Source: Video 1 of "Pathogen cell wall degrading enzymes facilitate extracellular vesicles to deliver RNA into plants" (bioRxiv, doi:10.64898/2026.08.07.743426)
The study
The authors collect extracellular vesicles (EVs) from liquid cultures of the plant-pathogenic fungus Botrytis cinerea, apply them to Arabidopsis thaliana leaves, and test whether and how their small RNAs get into plant cells.

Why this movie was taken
It is part of the basic description of what happens when vesicles are put on an intact leaf surface. A detached leaf of a young transgenic reporter plant was covered with a drop of "crude BcEVs" (the ultracentrifugation pellet, which may also contain co-precipitated soluble proteins; about 1.1x10^13 particles/ml; 10 or 50 µl, the paper gives both). Green is the GFP channel. In this reporter the RNA endonuclease Csy4 keeps GFP off; GFP is made if specific fungal small RNAs silence Csy4. The vesicles themselves are not labelled. One panel, whole leaf, widefield fluorescence, 5x objective, no untreated control in view. The printed clock runs from 00:00 to 48:00, read as hours:minutes after treatment; the methods give one image every 20 to 60 min. No scale bar is visible in the first and last frames.

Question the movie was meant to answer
Does GFP fluorescence in the leaf change after the vesicles are applied, and if so when, where and in what pattern?

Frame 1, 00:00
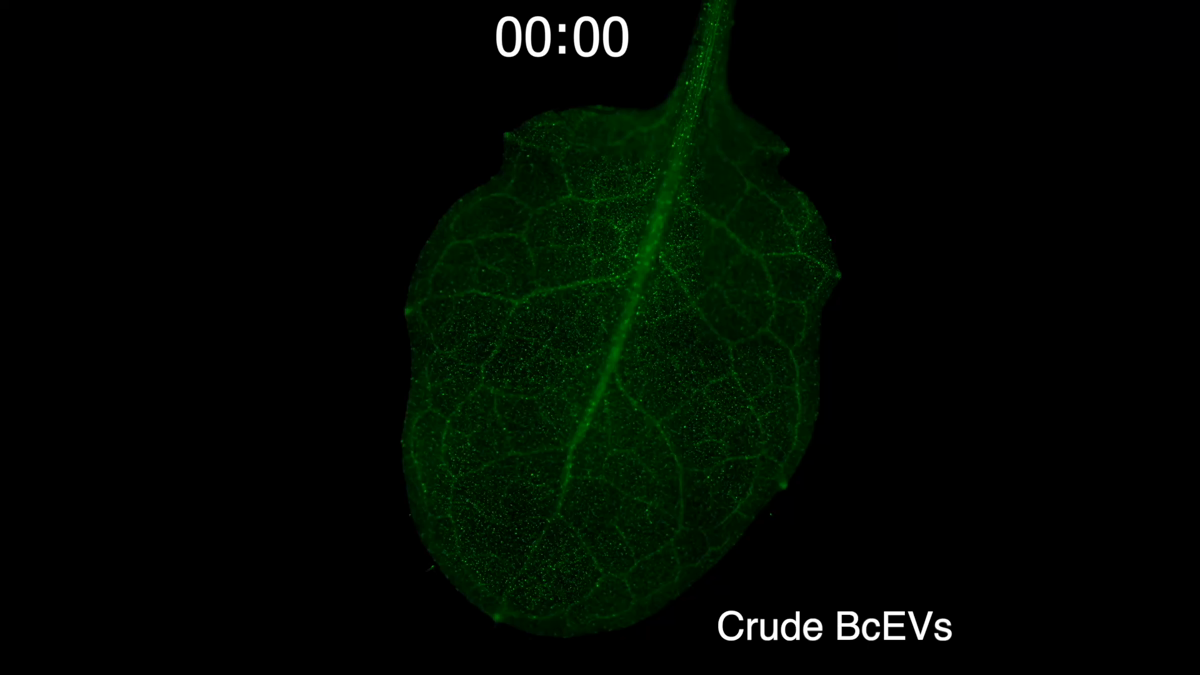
This is a detached Arabidopsis leaf whose cells carry a double-negative switch. The endonuclease Csy4 keeps GFP off, presumably by cutting its transcript. If specific Botrytis small RNAs silence Csy4, GFP can accumulate. In earlier infection work, such fungal RNAs were loaded into the plant's own AGO1 and directed it against host mRNAs. Here purified vesicles replace the fungus, so their cargo must pass the cuticle, the cell wall and the plasma membrane, or enter through openings such as stomata. GFP reports the end of that chain, not the vesicles' position, and should lag by hours while existing Csy4 decays and GFP is made and matures.

At time zero the reporter is low but not dark. The blade is dim, the midrib and vein network stand out, and the tips of the marginal teeth, where hydathodes normally sit, are small bright spots. Fine puncta pepper much of the blade and petiole; they could be guard cells, nuclei or surface material, and their patchiness may partly reflect focus on an uneven leaf. This is too early for a silencing response, so it is probably autofluorescence, from lignified xylem for example, plus leaky GFP. Later gains must be judged against this baseline, remembering that wounding and ageing of a detached leaf can also change fluorescence.

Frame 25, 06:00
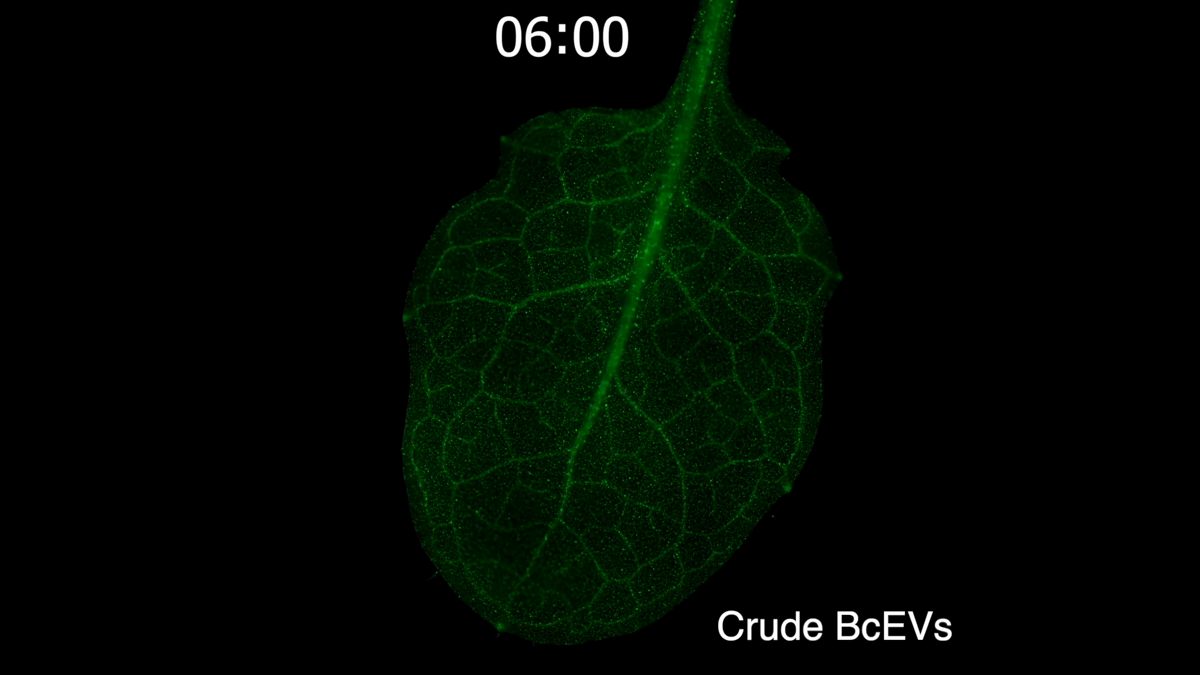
The leaf shows no clear reporter switch-on in its first six hours. No patch of blade or group of cells brightens strongly, and the tissue between the veins stays as dim as before or slightly dimmer. That fits the expected lag: even if fungal RNAs are already inside cells, existing Csy4 must fall before GFP can build up.

What changes is the vein network. Secondary and minor veins stand out more distinctly, most of the gain coming within the first few hours, and the puncta become more evenly spread across the blade. The margin also moves outward by a few percent at most, mainly toward the tip, so the blade is probably flattening, taking up water or growing a little. This would bring more tissue into focus, and puncta over the midrib sharpen then soften again, as a focus shift would produce. A weak early GFP gain in vascular cells remains possible, but sharper veins alone cannot show it.

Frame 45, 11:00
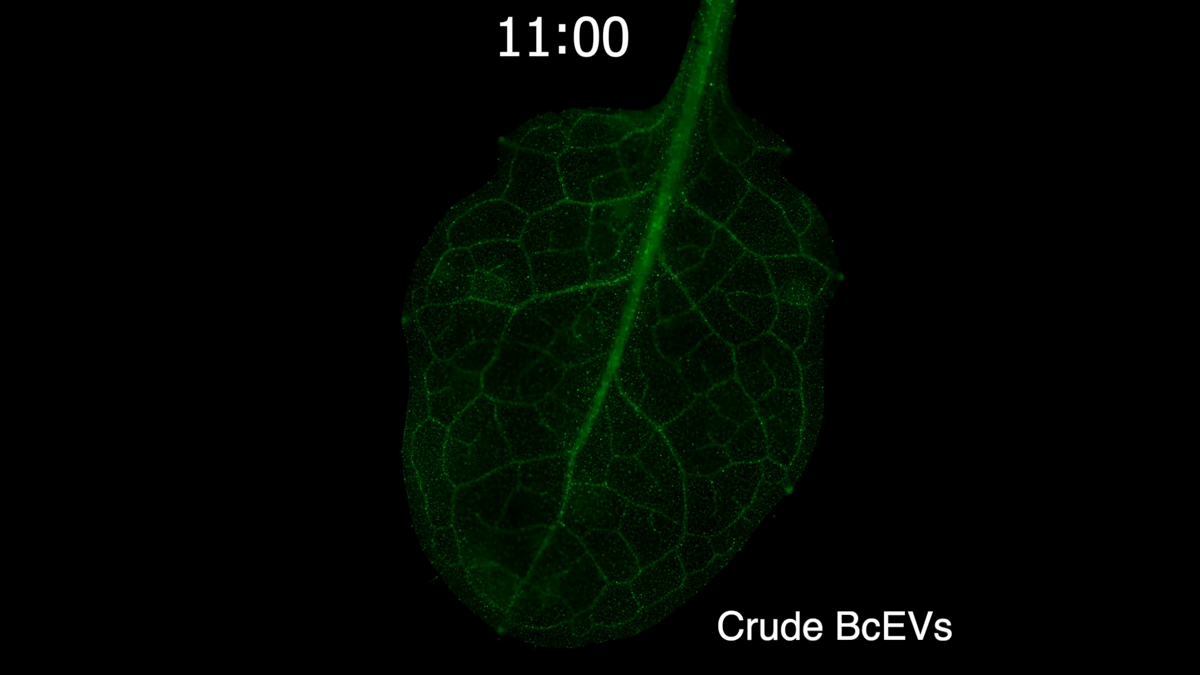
The leaf is now splitting into scattered groups of cells that gain signal and a blade that loses its diffuse glow. Faint patches emerge between veins near one margin and inside the tooth on the opposite margin at about eight to ten hours, and two more rise beside the lower midrib and left of the mid-midrib. By 11:00 these four groups have gained roughly a fifth to a third since 06:00. Meanwhile the tissue between veins loses about a fifth of its glow, and the darkest areas more. Patches beside the upper midrib and toward the tip show up mainly because they keep their level while their surroundings dim.

The gains would fit Csy4 falling locally below the level that keeps GFP off. Separate starting points argue against spread from one site or delivery along the veins. Uneven wetting, RNA entry through particular stomata, or cell-to-cell differences in Csy4 could each explain the patchiness. The fading glow is probably not silencing: bleaching of autofluorescence, a thinning film of applied liquid, or loss of leaky GFP are all possible. Local stress autofluorescence also remains possible, so continued absolute gain in the same patches is the test.

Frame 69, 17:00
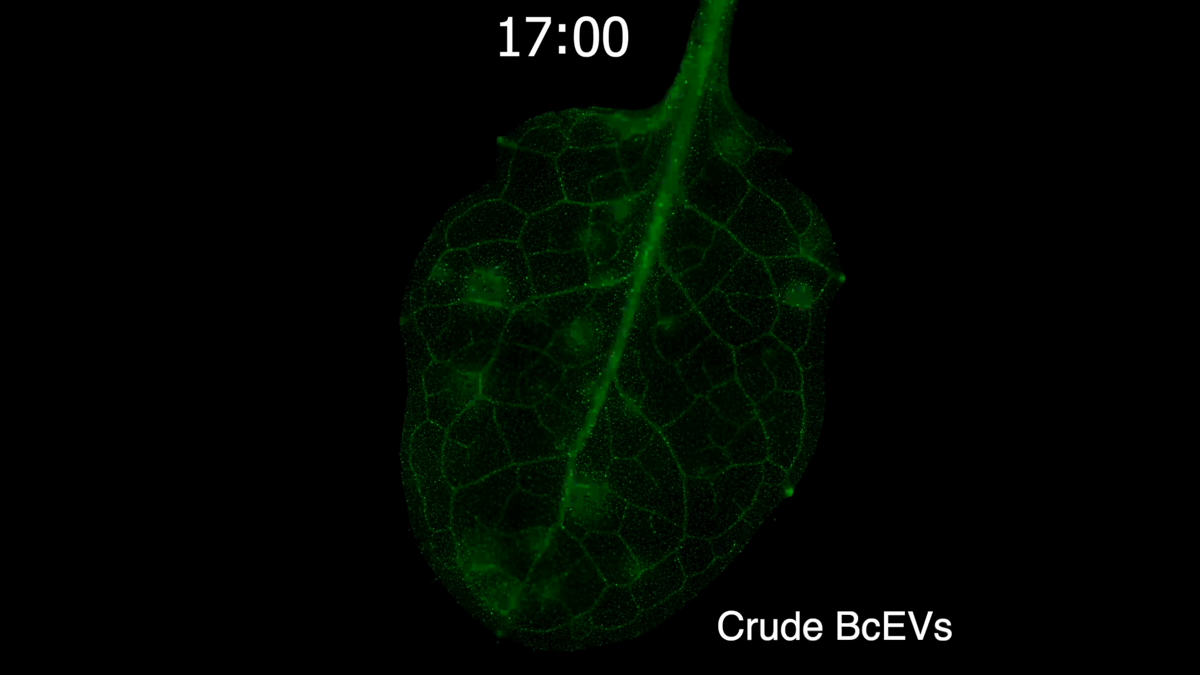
The leaf is now switching on fluorescence in many separate islands, which strengthens the case for GFP accumulation. The patches in the tooth, in the opposite half-blade, beside the lower midrib and left of the mid-midrib have gained about half or more since 11:00, while the blade between them dims further. New ones join: at the blade base beside the petiole from about 12:00, at a vein junction by about 14:00, and in the strip of blade just basal to the tooth's vein by about 16:00. The petiole edge and two tooth tips, where hydathodes normally sit, brighten as well. The patch beside the upper midrib has barely gained. One abrupt rise at 15:30 hits nearly all bright tissue within a single half-hour step, with loss of fine detail, so that jump is probably image processing laid over a gradual gain.

Each island must contain many cells. Probably neighbouring cells received cargo together, or silencing RNAs or GFP moved locally through plasmodesmata. Some islands touch veins, but their staggered starts show no wave along the network. Gain at tooth tips would fit cargo entering through hydathode pores or liquid collecting there. Local stress remains a rival: co-precipitated fungal proteins could injure cells and raise autofluorescence, and this channel alone cannot exclude that.

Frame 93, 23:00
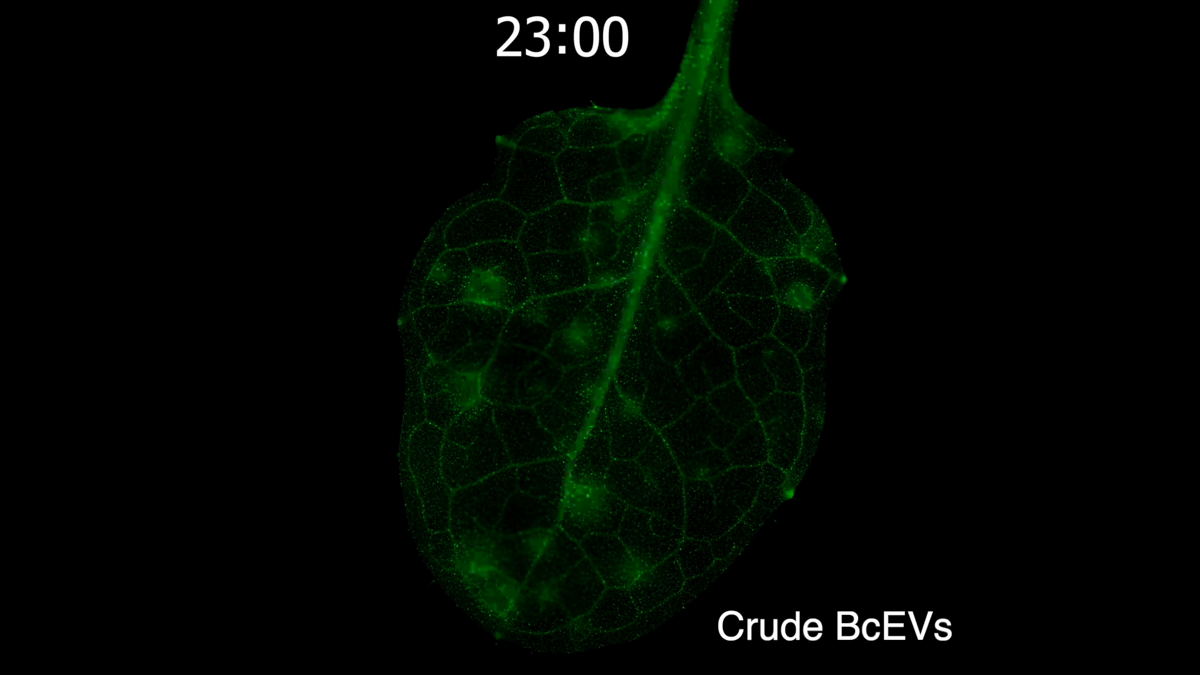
The leaf is now building up its existing responding islands more than recruiting new ones. Nearly every island brightens gradually, by about 10 to 30 percent over six hours, most near the tip and at the blade base beside the petiole. The patch beside the upper midrib, flat until now, begins to rise and becomes more compact. The strip of blade just basal to the tooth's vein gains most, by about half, and the petiole and the blade-base margin brighten by about a quarter. If this is GFP, production still outruns loss; there is no sign yet of balance.

The islands do not visibly advance across the blade or fuse, and the tissue between them dims slightly. If silencing RNAs move between cells, they therefore appear to stay local, without a self-amplifying relay. Puncta look stronger inside several islands, notably the one in the marginal tooth. They could be GFP-rich nuclei or guard cells, although sharper focus contributes. No expanding lesion or tissue collapse appears, which weakens spreading necrosis as an explanation but leaves contained stress autofluorescence possible.

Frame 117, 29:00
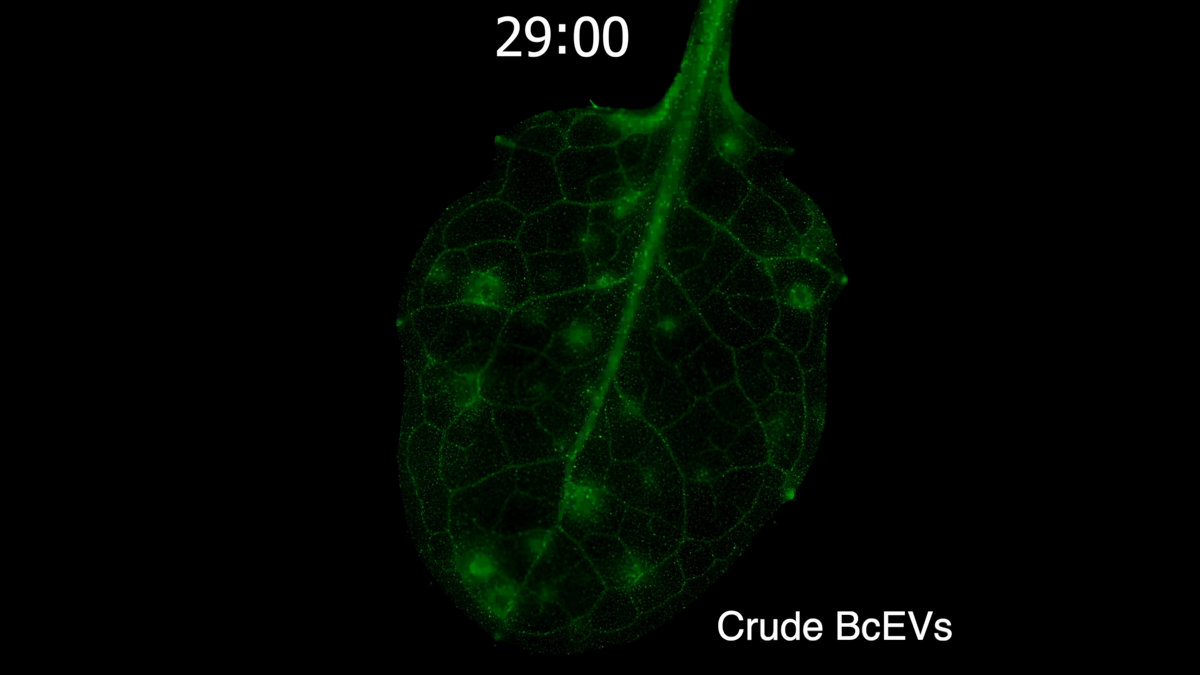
The responding islands are becoming brighter and more concentrated rather than larger. Beside the petiole, one diffuse patch develops a bright core, its width at half height shrinking by about a quarter, and the patch near the tip also gains a core. The islands alongside the upper midrib brighten by about 30 percent, and so do the petiole and the basal blade margin, nearly as much. A weak new patch appears between veins in the distal half near the toothed margin. In the marginal tooth and the opposite half-blade, signal forms a ring around a dimmer centre. The patch by a vein junction has stopped gaining, and most intervening tissue stays dim.

If this is GFP, cells within an island differ in output: inner cells keep gaining while those at the edge stay level, perhaps because they received less silencing RNA. The cores and rings could also mark local anatomy, such as cells around trichome bases, which might trap fluid or admit cargo; this is a guess, since trichomes are not resolved here. A dim ring centre could equally be non-responding or injured cells. Unequal changes among islands argue against focus alone.

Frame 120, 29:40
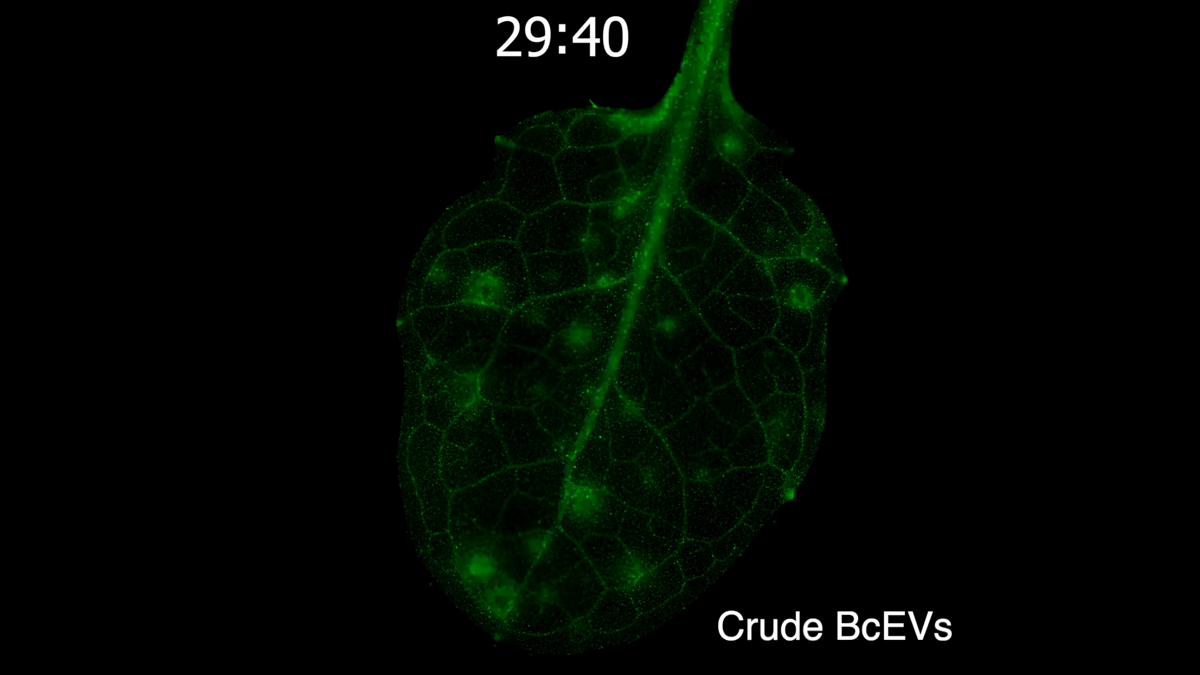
The leaf did not visibly change in this interval, which spans only one new half-hourly picture. Every responding island keeps its place, extent and brightness, including the bright cores near the tip and beside the petiole and the rings in the marginal tooth and opposite half-blade. No new group of cells switches on, and the tissue between islands stays dim.

A pause this short is expected if the signal is GFP. The protein is usually stable for many hours in plant cells, so slow synthesis or turnover would barely show, and this stillness does not mean that silencing has stopped. Half an hour is also too short to tell whether the cores and rings are lasting differences between cells. The brightest puncta, along the midrib and in the island beside its lower part, hold their positions, so they are probably fixed to the tissue, as guard cells or adhering particles would be, rather than drifting in the applied drop.

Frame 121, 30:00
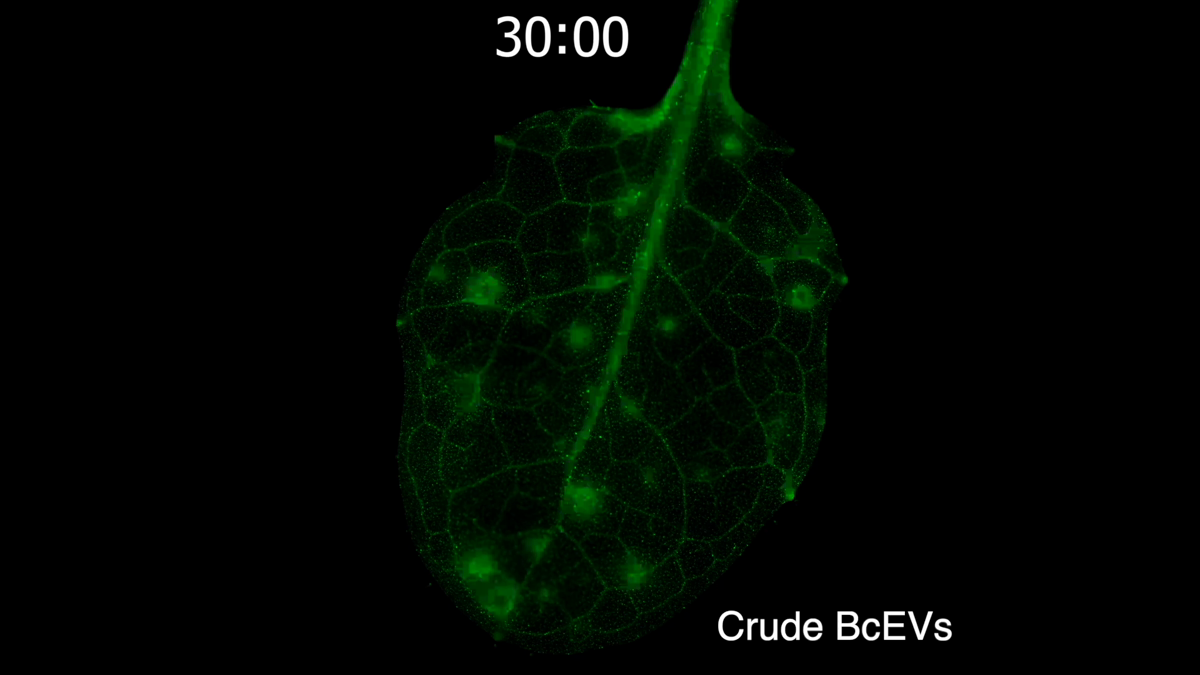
The leaf shows no convincing biological change in this single step. The same groups of cells stay bright beside the petiole, along the midrib and near the tip, no new island appears, and the tissue between them remains dim. GFP made or lost in so short a time would be hard to see against what the cells have already accumulated.

Nearly all bright tissue, from the petiole to the tip, reads about 6 to 15 percent higher at once, while the midrib and dim blade do not change. The islands look smoother and blocky and puncta along the midrib fade, so image processing explains the jump better than a burst of GFP synthesis in every island. It may simply catch up with slow gains already under way. The ring in the marginal tooth survives, while the opposite ring's centre partly fills in; that filling deserves little weight, as do any gains in puncta.

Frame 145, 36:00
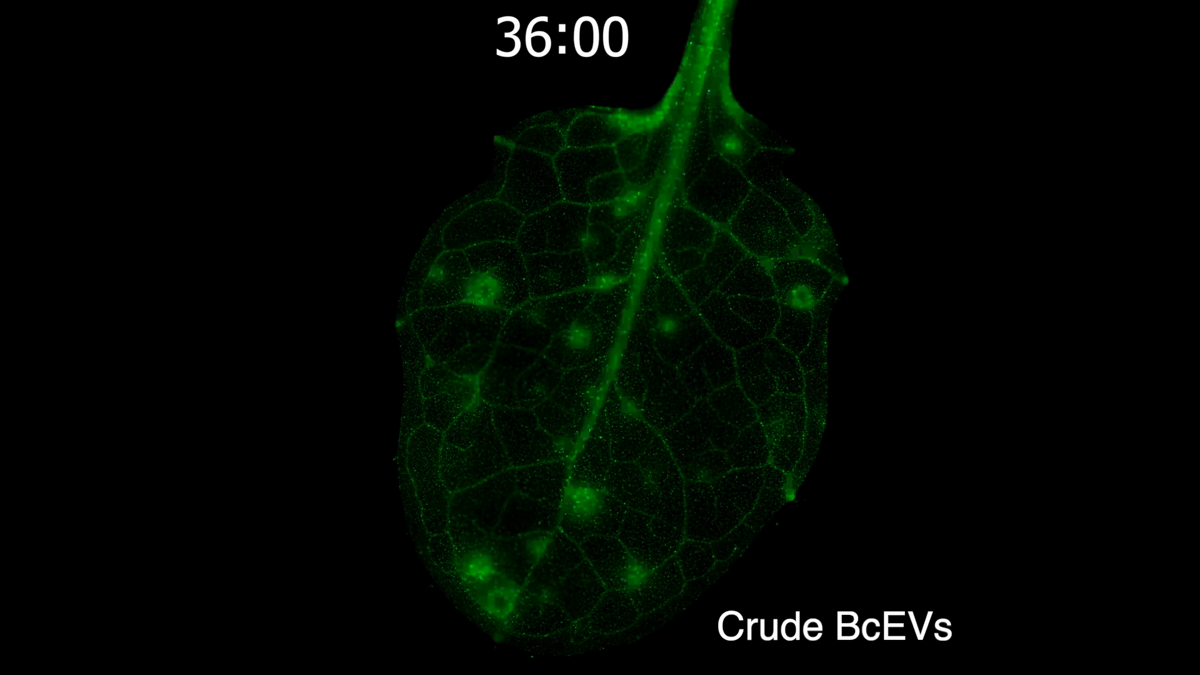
The leaf is now dividing into islands that still gain and weak tissue that has stopped gaining. The core near the tip brightens by about a sixth over six hours, the ring beside it and the basal blade margin by about a tenth, and the islands beside the petiole and in the tooth hold level. Late in the interval a new, weak glow starts in the basal blade, in the mesh between the petiole and the island beside the upper midrib. Around one vein junction the diffuse glow only thins slightly, and faint patches elsewhere in the blade also weaken or hold.

If the signal is GFP, some strongly responding cells still make more than they lose, while weaker ones may be recovering Csy4 as their supply of fungal RNA runs down. Minor veins sharpen gradually in the basal blade, so better focus could account for some of the new glow there and gives little evidence of vascular GFP.

The marginal-tooth ring persists, one near the tip becomes clearer, and the ring in the opposite half-blade regains a dimmer centre, so its filling at 30:00 was probably transient. Contained stress autofluorescence could also persist this way.

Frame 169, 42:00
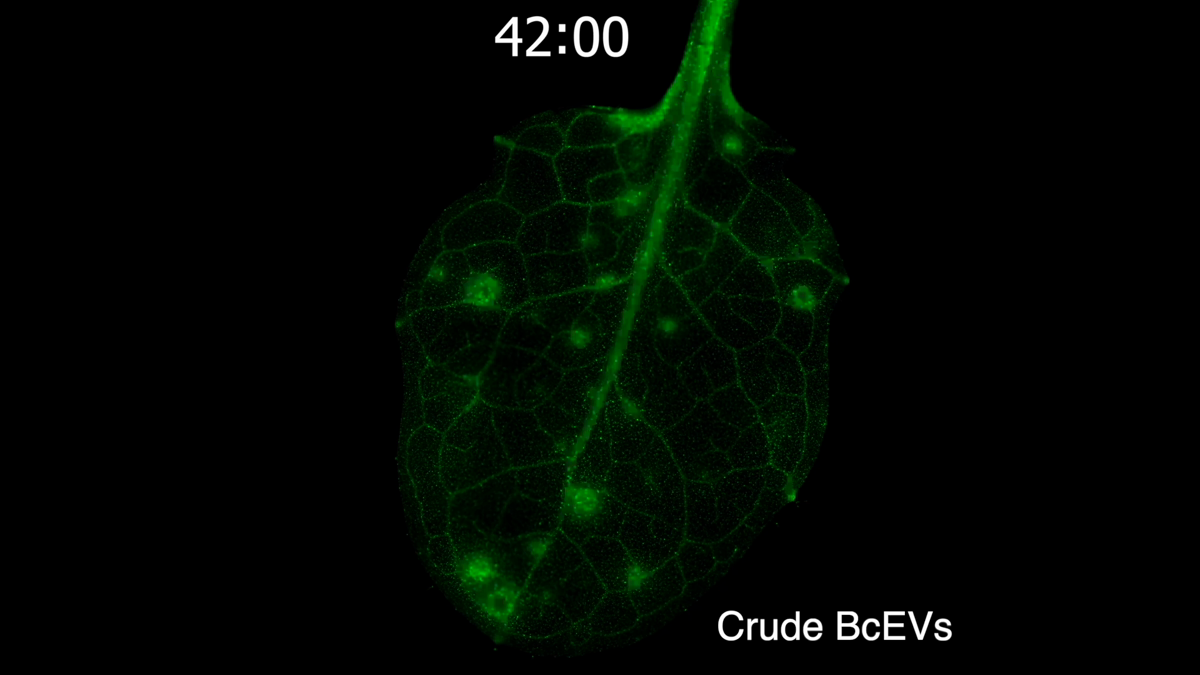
The leaf is now gaining in some places and losing in others. The islands near the tip, beside the lower midrib and in the opposite half-blade still brighten by about 5 to 12 percent, as does the basal blade margin, and the young weak patch in the basal mesh strengthens further. Over the same six hours the glow around the vein junction falls by about a sixth, the island left of the mid-midrib loses its outer part, and the strip basal to the tooth's vein and the tooth tips weaken. The tooth and petiole-side islands stay nearly level.

Opposite trends in one leaf make a focus shift or bleaching alone an unlikely cause. If the signal is GFP, fading cells are probably regaining Csy4 while others still make more than they lose. Stress chemistry is another route: in Arabidopsis, salicylic acid lowers GFP fluorescence without lowering the protein (PMC5441896), so dimming need not mean less GFP.

The tooth ring keeps its dark centre, supporting a lasting local difference between cells. The blade outline does not change and no tissue collapses, though contained stress autofluorescence remains possible.

